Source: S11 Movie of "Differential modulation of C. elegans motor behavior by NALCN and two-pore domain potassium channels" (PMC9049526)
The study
The authors use genetics and behavioral assays in the nematode C. elegans to ask how two-pore domain potassium (K2P) "leak" channels, encoded by twk genes, and the sodium leak channel NALCN contribute to body posture and crawling. They make single and double mutants and score body curvature (wave amplitude divided by period) and body bends after a gentle touch with a worm pick: tail touch for forward movement, head touch for backward movement.

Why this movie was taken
It belongs to a set testing genetic interactions between twk genes. It is labelled "Forward" and shows a twk-7(lf) twk-40(lf) double loss-of-function mutant. In the assays, young adults crawl on an agar (NGM) plate with a thin bacterial lawn; that the movie used the same conditions, including tail touch, is presumed. Single panel, transmitted light, no fluorescent marker. No clock or scale bar is visible in the supplied frames; frame interval and scale are not stated.

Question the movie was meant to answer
What are the body curvature and forward crawling of an animal lacking both twk-7 and twk-40 function?

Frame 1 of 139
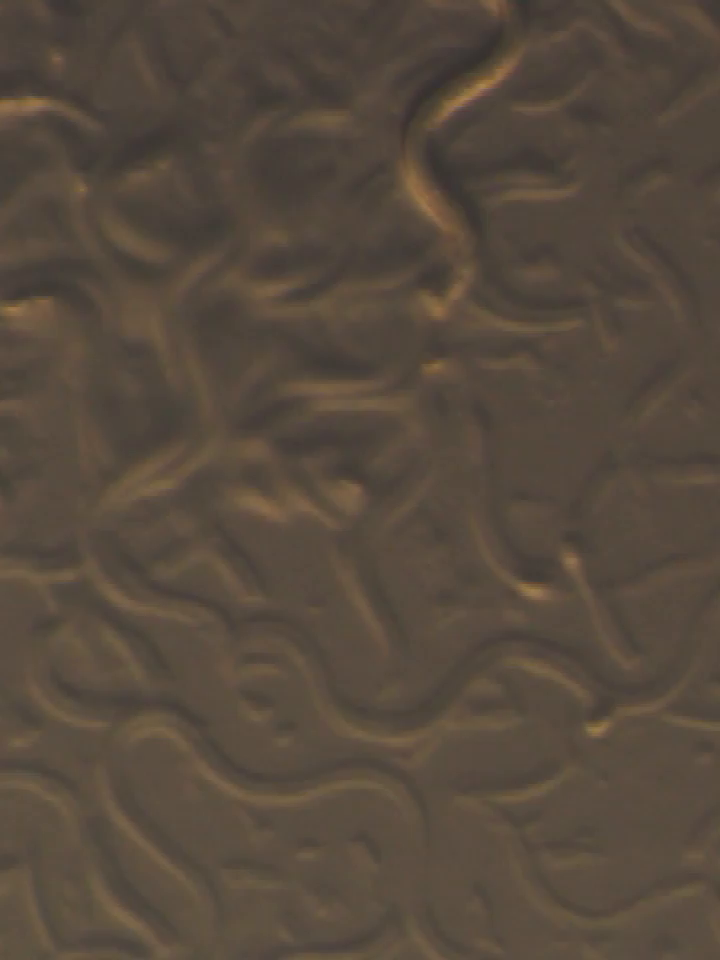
The system is the motor circuit of a crawling C. elegans. Cholinergic motor neurons excite body-wall muscle on one side while GABAergic neurons relax the opposite side, and alternating dorsal and ventral contraction sends a bend along the body. Normally, B-type motor neurons drive forward crawling, with waves passing from head to tail, while A-type neurons drive backing. How readily these cells fire depends partly on leak currents: K2P potassium channels pull the membrane toward rest, while NALCN lets in depolarizing sodium. Losing TWK-7 and TWK-40 would therefore be expected to make the neurons that use them more excitable. The double mutant asks whether the two losses add up, or one masks the other, in bend depth and forward crawling.

What appears to be the animal lies partly in view at the upper edge, its body thrown into smooth alternating bends, so both sides of its musculature can contract. One still cannot show whether it is moving, in which direction, or which end is the head. The sinuous grooves across the lawn are probably tracks from earlier crawling, but their makers are unknown, so they cannot be assigned to this mutant. No touch is visible yet.

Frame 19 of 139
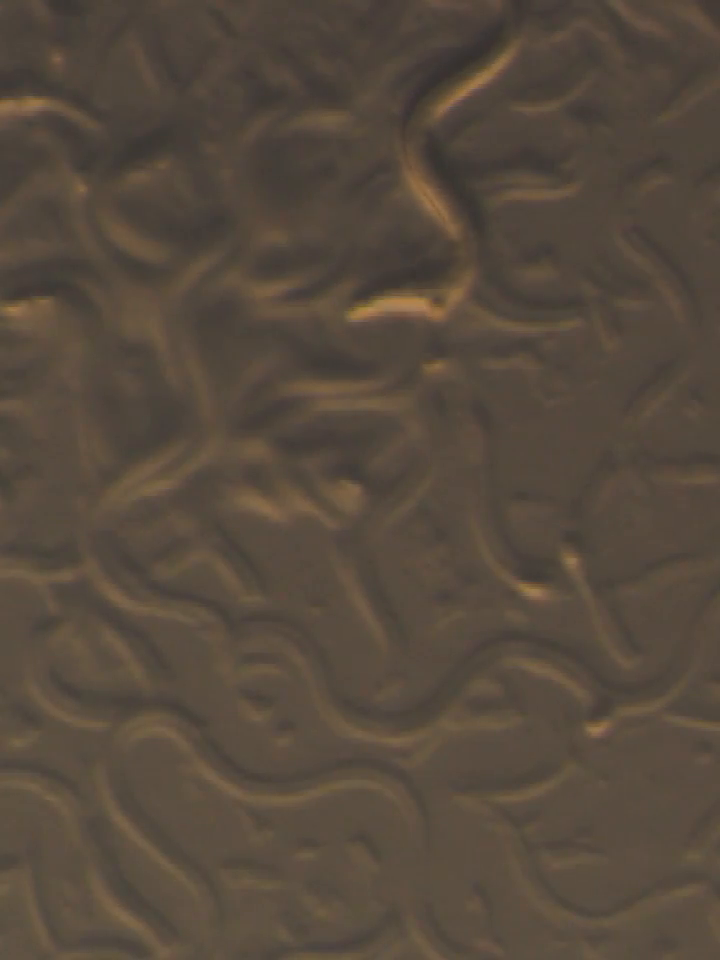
The double mutant is now crawling, which confirms that the sinuous form is the animal. The first few frames repeat one image, so they do not show a pause. Once the images change, its leading end pushes steadily out of a tight bend and begins to curve the opposite way, gaining nearly a fifth of a body length. Given the "Forward" label, this end is probably the head, though anatomy does not settle it.

The body behind slides along nearly the same curved path. Bends that stay almost fixed on the agar while the animal advances must be moving backward along its body, so each segment repeats the bend of the one ahead with little slip. This is the head-to-tail wave expected if B-type motor neurons drive muscle in sequence, probably coordinated by the stretch-dependent activation of these cells described in other work (PMC5780044). Losing both channels has therefore not abolished alternating contraction or wave propagation. The leading bend is sharp, but one bend cannot show exaggerated curvature. No pick is visible, so the trigger remains unknown.

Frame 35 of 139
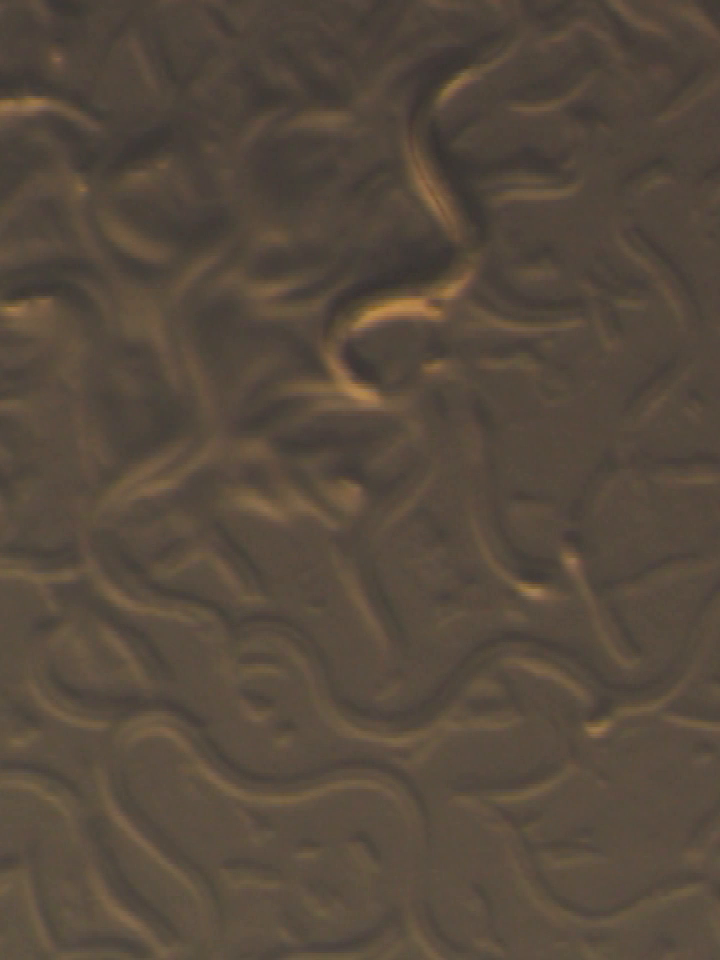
The double mutant builds a new deep bend at its leading end while the bends behind it keep passing rearward. The tip advances, turns to one side and keeps turning the same way until it points almost back on itself, leaving the front of the body in an open C. Muscle on the inner side of the C is probably contracting while the opposite side relaxes, before the alternation switches sides.

The trailing body still threads through the sharp bend behind, which stays nearly fixed on the agar. Propulsion and bend propagation therefore continue without obvious slip or reversal. The rear is drawing into view and appears to narrow where it leaves an empty groove, which fits a tail and supports forward crawling.

The C alone does not show exaggerated curvature: the wild-type animal in the same movie set also forms an open C at its head while crawling forward, and a steering turn could look similar. If the bend is deeper than normal, the cause need not lie in the motor neurons themselves. TWK-40 has been shown to regulate the premotor neuron AVA (cited in PMC11811770), so changed drive from above is also possible.

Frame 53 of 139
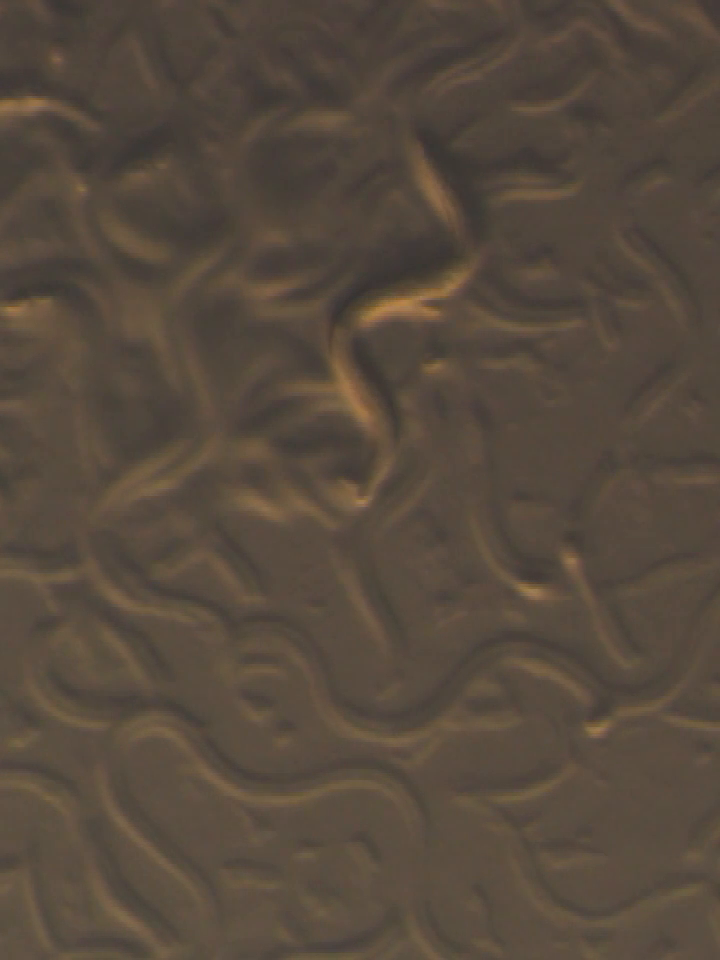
The double mutant switches its front end to the opposite bend, so the alternation between its two sides of muscle is intact. The open C relaxes as the tip pushes out of it. Midway through the interval the tip hooks the other way, and by the end the front has drawn out into a new bend of opposite sign. Motor drive probably passed to the previously relaxed side while inhibition released the other. This favours ordinary undulation over a sustained steering turn.

The two sharp bends behind stay nearly fixed on the agar as the body feeds through them, and the narrow rear follows the same track, leaving an empty groove. Forward propulsion therefore continues with little slip.

Three successive bends now share the body, and the older two remain sharp as they pass rearward, each turning the body through about 120 degrees. Bends in the wild-type animal of the same set turn it through roughly 60-100 degrees, while those of the twk-40(lf) single mutant exceed 130. Bending in this animal is thus somewhat deeper than in that wild type and extends beyond the head, but it falls short of the single mutant. One animal of each genotype cannot establish either difference.

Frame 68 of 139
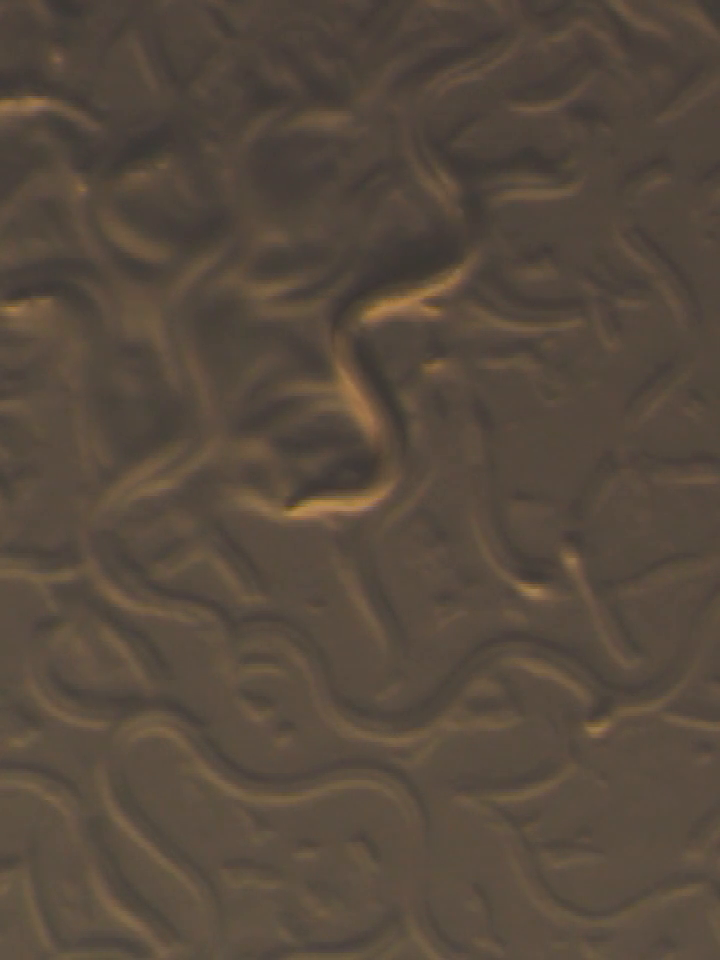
The double mutant completes its newest bend and starts the next one, so the undulation cycle keeps running without stalling or reversing. The tip first hooks inward, most tightly around the middle of the interval. It then swings outward as it advances, leaving a nearly right-angled bend just behind it and tilting slightly the opposite way at the end. Head and neck muscle on the inner side probably contracted first, before drive began shifting to the other side.

The hook opens at the tip while sharp curvature remains just behind, as expected if the bend passes from head motor circuits to B-type motor neurons. The thin rear withdraws from its groove by roughly as much as the front gains, so contraction is still converted efficiently into forward movement.

Deep, closely spaced bends now run through most of the body, which would raise the amplitude-to-period score. In this animal, pronounced bending coexists with effective forward crawling, but the contribution of each channel remains unresolved.

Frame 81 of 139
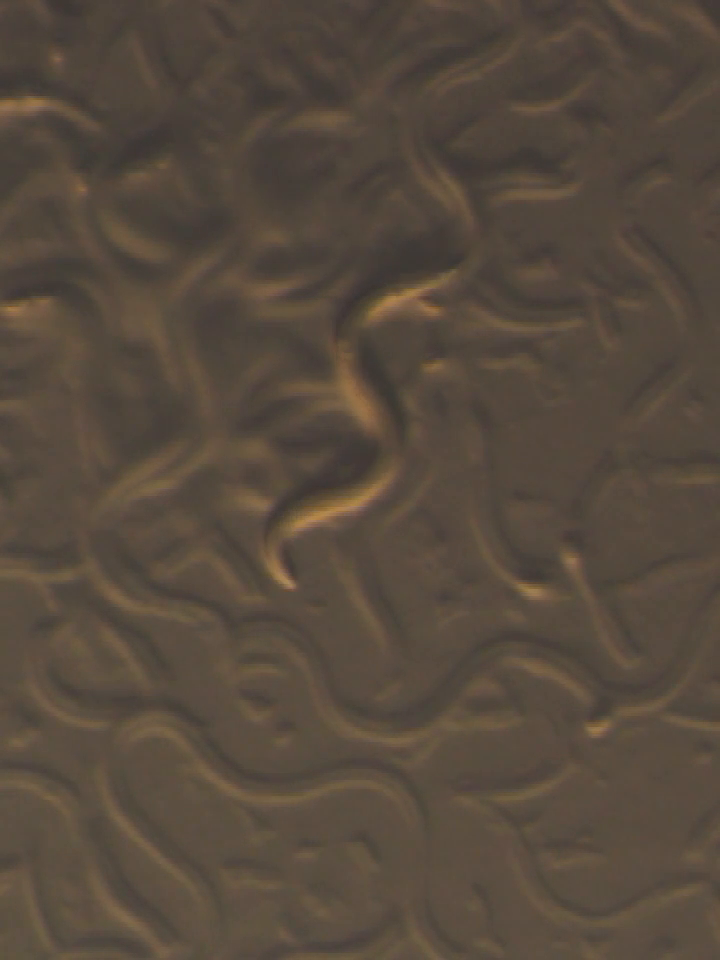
The double mutant makes another left-right switch at its front, passing motor drive to the muscle that had been relaxed. The tip barely changes at first, then turns away from the previous bend and advances quickly, ending as a tight hook of opposite sign. The body behind meanwhile keeps sliding along its track at a nearly constant pace, about 1.5-2% of body length per new image. The tip's slow start therefore belongs to the head's side-to-side swing and is not a pause in thrust. It may be the phase when excitation is falling on one side and rising on the other, though neuronal activity is not visible.

The bend just behind the head opens from nearly a right angle into a gentler curve, so it does not keep its full depth as it moves back along the body. The older bends hold their place on the agar, and the narrow rear withdraws along its groove, so the animal still gains ground.

This relaxation shows that the mutant's muscles are not locked in contraction: excitation still ends on time for alternation.

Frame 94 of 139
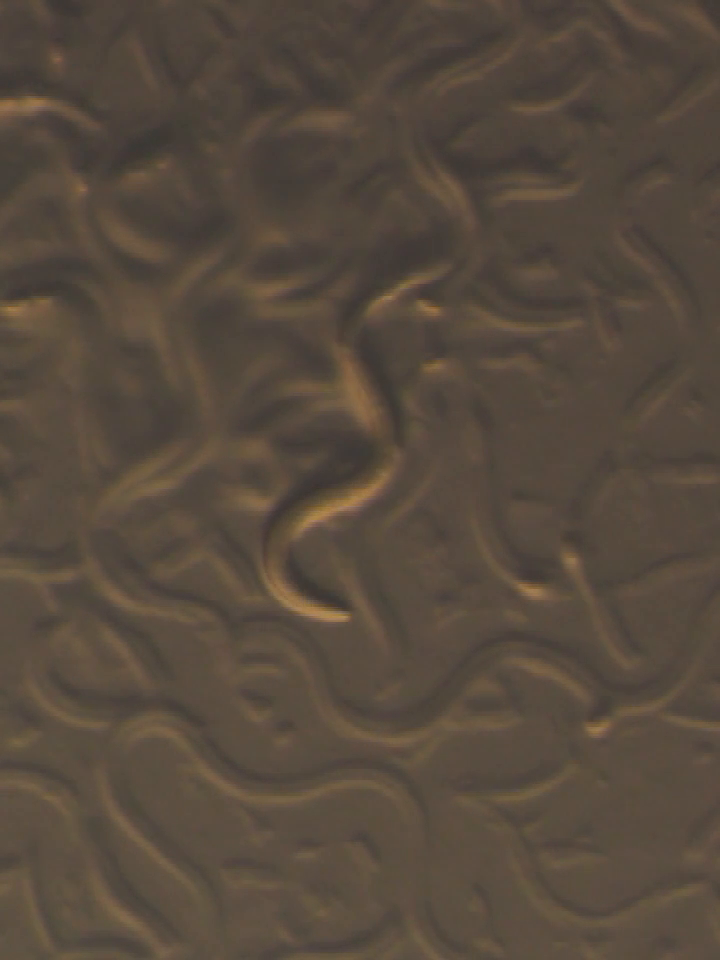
The double mutant deepens the bend it has just begun instead of switching sides again. The tip's hook first loosens and the front pushes forward almost straight. It then curls again toward the same side, steadily, until the head points sideways and the front forms a broad, open C. Muscle on the inner side probably eased briefly, then contracted over a longer stretch of neck. A small exploratory head movement riding on the slower body bend could also explain the early loosening. The wild-type animal of the same set shows a milder version while forming its own C, so this need not come from losing the channels.

Curvature has spread from the tip into the neck, as expected if head motor circuits set the bend and B-type neurons carry it back. The older bends hold their place on the agar and the thin rear withdraws a little along its track, so the animal still crawls forward.

A second deep C shows that strong front bending recurs in this animal. Because the wild-type head also reaches a C, the head bend alone cannot be attributed to either channel.

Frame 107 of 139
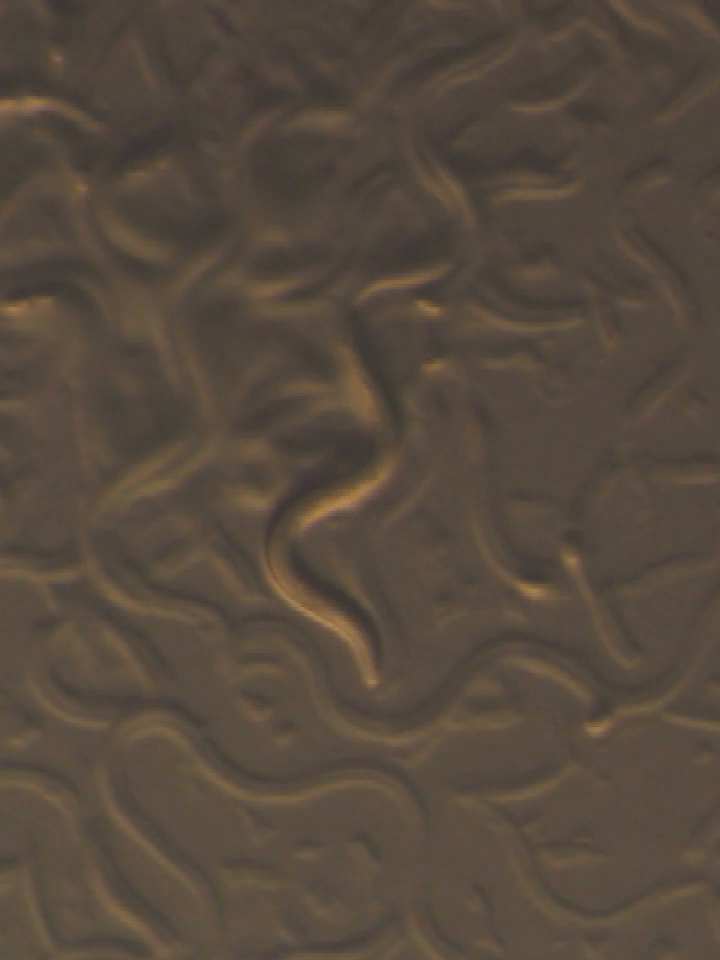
The double mutant ends its second deep C and passes drive to the other side of its front muscles, so the next half-cycle begins. The head first straightens and gains little ground. It then swings away from the C and advances faster, finishing with the tip tilted the opposite way. Muscle inside the C probably relaxed from the tip backward as excitation rose on the outer side. The tip again starts slowly and then moves quickly, as in the earlier switch. Where its sliding can be followed, the body behind keeps its usual pace, so the slow phase reflects the head swinging out of the bend while thrust continues.

The C opens along the neck but persists as a deep bend farther back, nearly fixed on the agar as the body moves through it. The thin rear seems to be leaving the last occupied bend, though its outline blends with the groove there. Forward crawling therefore continues without reversal.

Strong bending recurs in both directions, and each bend is released in turn. The rhythm therefore works, but which channel, if either, deepens the bends cannot be read from it.

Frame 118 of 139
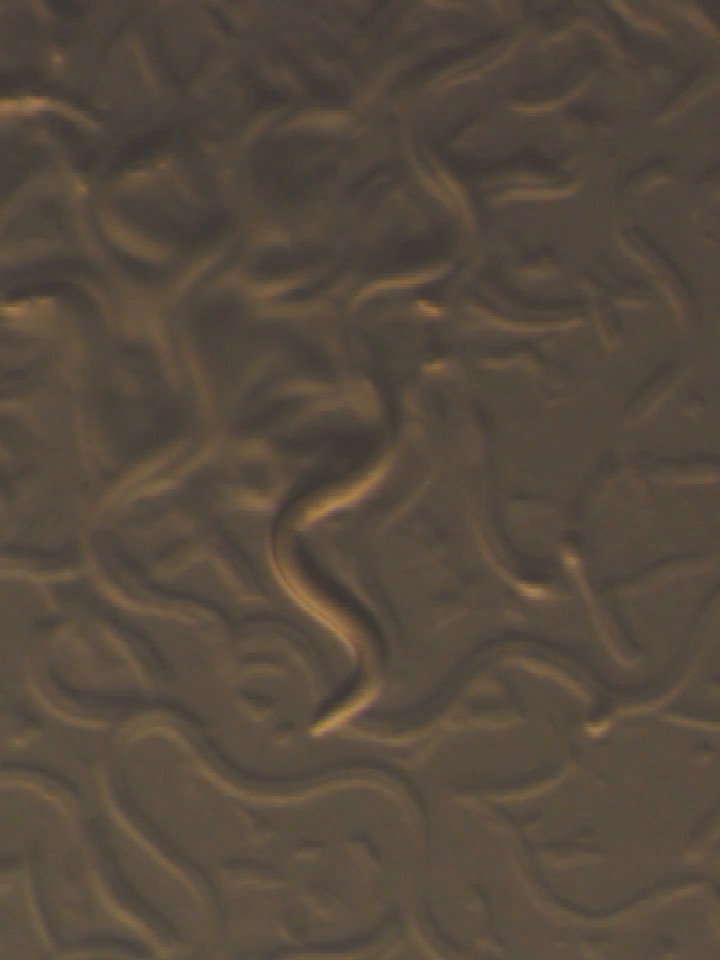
The double mutant carries through the switch begun in the last interval, turning its front bend to the opposite side with no long handover pause. The head curls steadily until a short hook lies at roughly a right angle to the neck. It then opens slightly as the tip pushes onward, leaving the sharpest curvature just behind it. Muscle inside the hook probably contracted from the tip back into the neck, with tip drive easing first. As in the earlier loosening, this could be a small head movement riding on the slower body bend. The head also reaches and crosses an old groove, so contact with its ridge may have influenced the hook.

The preceding bend stays deep and nearly fixed on the agar while the thin rear draws out of its upper track, so forward propulsion continues. Sharp head bends again alternate within a working rhythm, but this single animal cannot show how the two channel losses combine.

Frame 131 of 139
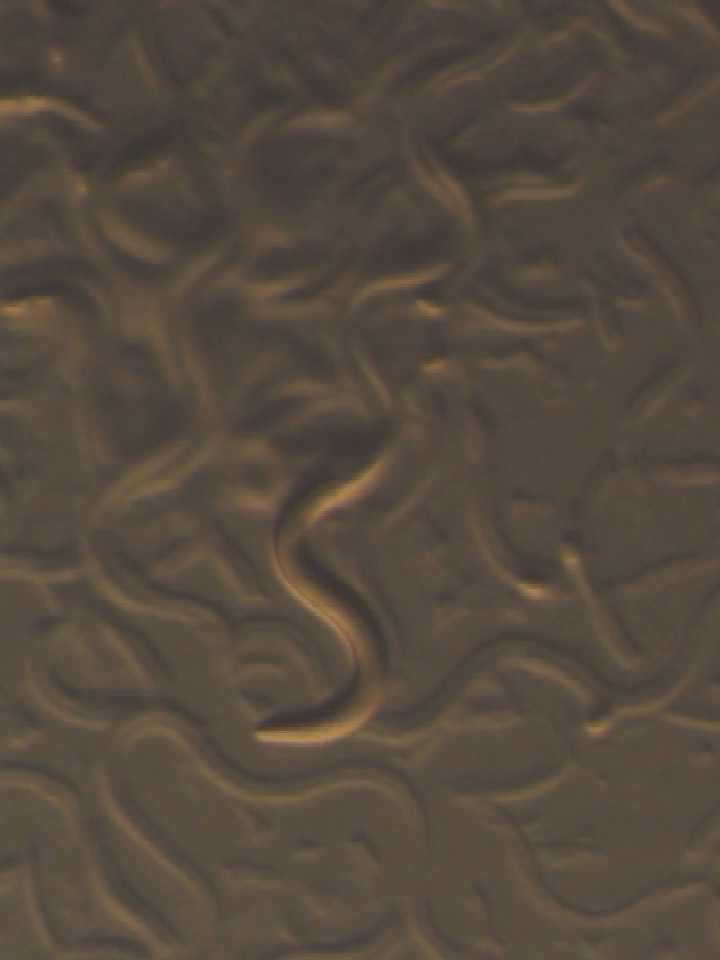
The double mutant builds its front bend in two steps, as it did for the second deep C, but now on the opposite side. The head first pushes forward nearly straight, so the sharp corner behind it loosens. After the middle of the interval it curls again toward the same side, and head and neck form a broad, open C, with the tip just starting to ease at the end. Inner-side muscle probably eased at the tip, then contracted over a longer stretch of neck. Recurrence on both sides favours a quick head movement superimposed on a slower body bend. The second curl begins after the tip has passed the old groove, but it also comes as the tip draws within about a body width of the next groove and turns away from it. A response to the lawn surface therefore remains possible, though no contact is seen.

The bend before it stays nearly fixed on the agar while the thin rear leaves more of its track empty, so forward crawling continues. Deep bending is therefore not confined to one side, and alternation is intact, but neither channel's share can be assigned.

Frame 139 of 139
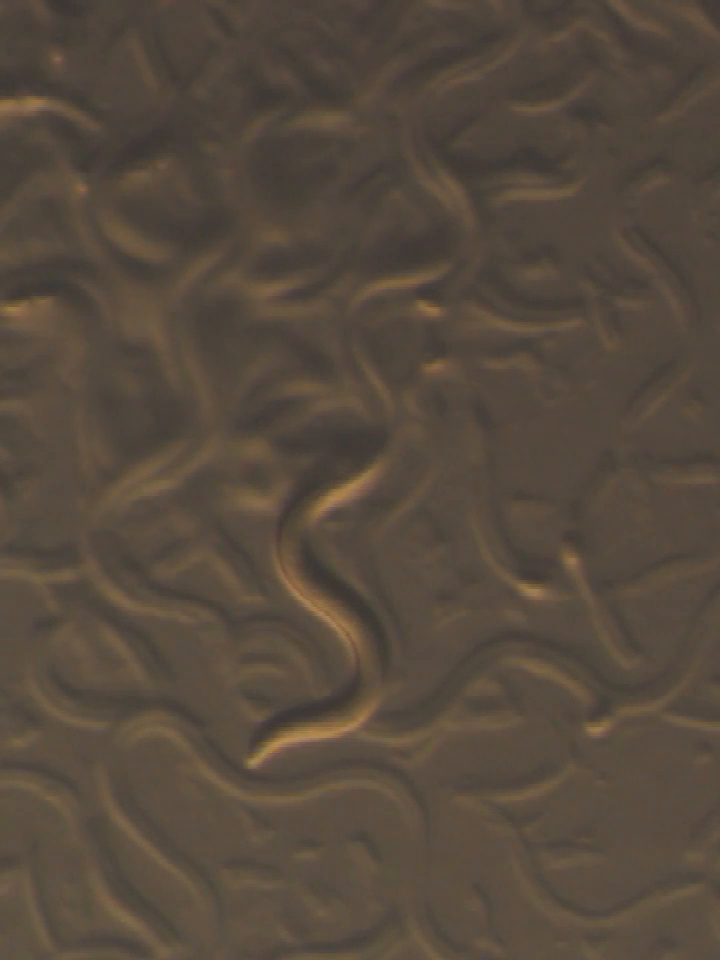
The double mutant ends the broad C and begins another left-right switch, starting at the tip. The head tilts steadily away from the C until the images stop changing, giving head and neck a shallow bend of opposite sign. Muscle inside the C probably relaxed at the tip first while the opposite side began to contract. Curvature persists behind the neck, as expected if the midbody follows the head with a delay.

The animal gains only a few percent of its length because the interval holds few new images: the last frames repeat one picture, so the apparent stop at the end is not a pause in crawling. Its head was still advancing at close to its usual pace when the changes ended.

Overall, this animal lacking TWK-7 and TWK-40 makes repeated deep bends on both sides and crawls forward about one and a half body lengths along its track without visible reversal. Its rhythm and wave propagation therefore survive. Its bends are moderately deeper than those of the wild-type animal in the same set and shallower than those of the twk-40(lf) single mutant, but these are single animals on different lawns. Whether one loss masks the other requires the twk-7 single mutant, more animals and measured bend periods.

